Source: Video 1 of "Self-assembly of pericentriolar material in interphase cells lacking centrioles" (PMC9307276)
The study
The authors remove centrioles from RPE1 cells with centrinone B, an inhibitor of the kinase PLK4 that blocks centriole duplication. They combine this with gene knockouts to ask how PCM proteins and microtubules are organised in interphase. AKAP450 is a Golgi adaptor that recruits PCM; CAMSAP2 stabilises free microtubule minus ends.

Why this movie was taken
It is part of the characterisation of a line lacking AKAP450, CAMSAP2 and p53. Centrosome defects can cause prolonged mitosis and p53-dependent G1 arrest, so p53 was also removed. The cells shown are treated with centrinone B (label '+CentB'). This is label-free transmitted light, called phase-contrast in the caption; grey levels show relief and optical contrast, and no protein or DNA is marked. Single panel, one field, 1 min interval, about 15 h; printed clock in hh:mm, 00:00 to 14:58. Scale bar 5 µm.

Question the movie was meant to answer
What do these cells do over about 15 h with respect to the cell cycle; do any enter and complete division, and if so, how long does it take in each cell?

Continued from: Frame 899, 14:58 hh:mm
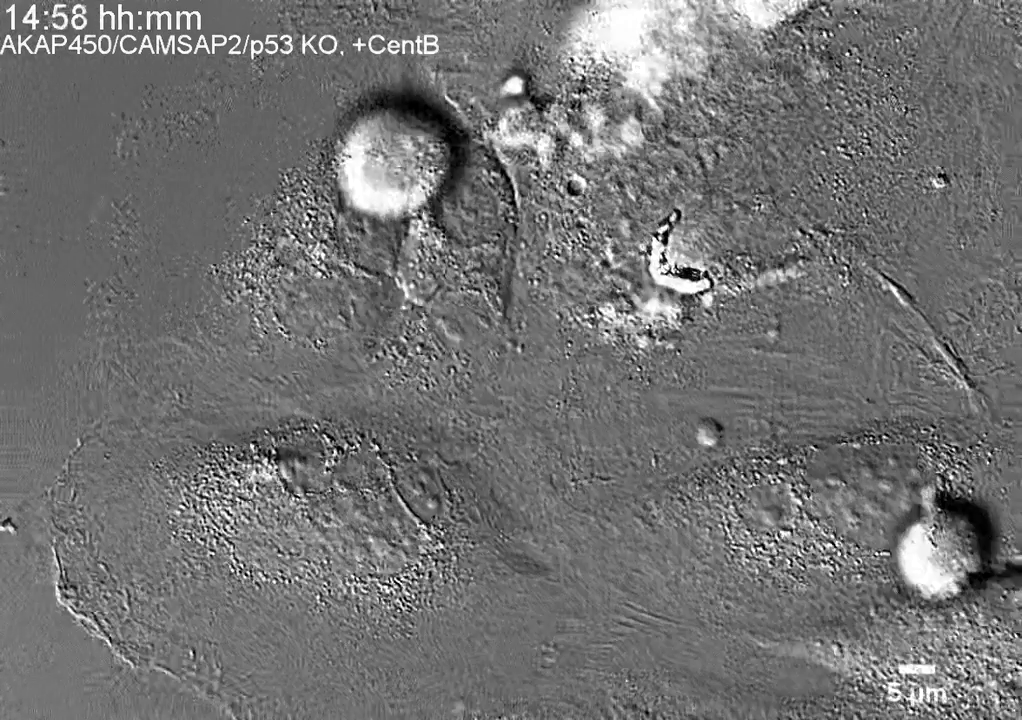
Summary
RPE1 cells lacking AKAP450, CAMSAP2 and p53, under centrinone B, still crawl, spread and contract despite their perturbed microtubule-organising sites. Until about 06:20 the visible cells stay in apparent interphase, and the lower-left cell's contraction at 03:28–05:04 reverses without division. From 06:24–06:40 the lower-left cell rounds up, followed within minutes by its central neighbour, as expected when adhesions loosen and cortical actomyosin tightens at mitotic entry. The central cell leaves this state at 07:44–07:52. Its two progeny draw apart to a neck by 08:52, merge in outline from 09:08, and by 12:04–12:24 are separate territories with nucleus-like outlines about 50 µm apart. The lower-left cell stays round until 10:30, cleaves into about four lobes by 10:34–10:36, regroups by 10:48 and flattens by 11:54. Slow acentriolar spindle assembly, holding the spindle checkpoint active, probably explains the delay; neither spindle nor DNA is marked, although a faint plate-like band appears at 10:10–10:22. By 13:48 the progeny contain several unequal, nucleus-like outlines. A third cell rounds at 13:50–14:06 and remains round at 14:58.

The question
Largely, yes. Three cells probably enter mitosis, judged by sustained rounding (06:24–07:12 for the first two; 13:50–14:06 for the third). The central cell exits after about 65–75 minutes (07:44–07:52) and most probably completes division: its two bodies part (08:52) and later occupy separate nucleated territories (12:04–12:24), although the abscission itself is not seen. The lower-left cell exits after about 230–250 minutes (10:32–10:34); its outcome is unresolved, with two daughters of about two nuclei each (13:48–14:58) now at least as likely as failed cytokinesis. The third is unfinished at about an hour. In RPE1 cells, rounding to division takes about 30 minutes with centrosomes and about 100 without (PMC4946878), so the central cell is moderately slow and the lower-left cell unusually slow even for an acentriolar cell. No post-mitotic cell visibly re-enters mitosis, but the follow-up is too short to judge arrest. Without an untreated control, the delay cannot be assigned to any one perturbation.

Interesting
1. The neighbouring cells round within minutes of each other, yet their rounded states differ more than threefold in duration. They might be sisters sharing entry timing but differing in inherited centrioles or PCM; this is speculative. Lineage tracking with centrin, PCM and chromosome markers would test it.

2. Both exits leave abnormal nuclei. The central cell's right daughter shows one large and one small outline, and the lower-left cell's progeny show about four after exiting with several simultaneous clefts (10:34–10:36). Chromosome scattering on poorly focused or multipolar acentriolar spindles could produce this, whether or not cytokinesis succeeds. I am moderately confident that nuclei are abnormal, less so of how many cells the lower-left one produced. Live histone and tubulin imaging with a membrane marker would test this; p53-positive cells would show whether their survival depends on p53 loss.

3. A spreading neighbour apparently crawls under the round cell and carries it about 10 µm in total (09:22–10:26); the third cell later drifts nearly 20 µm (14:06–14:44). Rearward actin flow may move weakly anchored mitotic cells. The movement is clear, its cause uncertain. Imaging F-actin in three dimensions while inhibiting Arp2/3 would help.

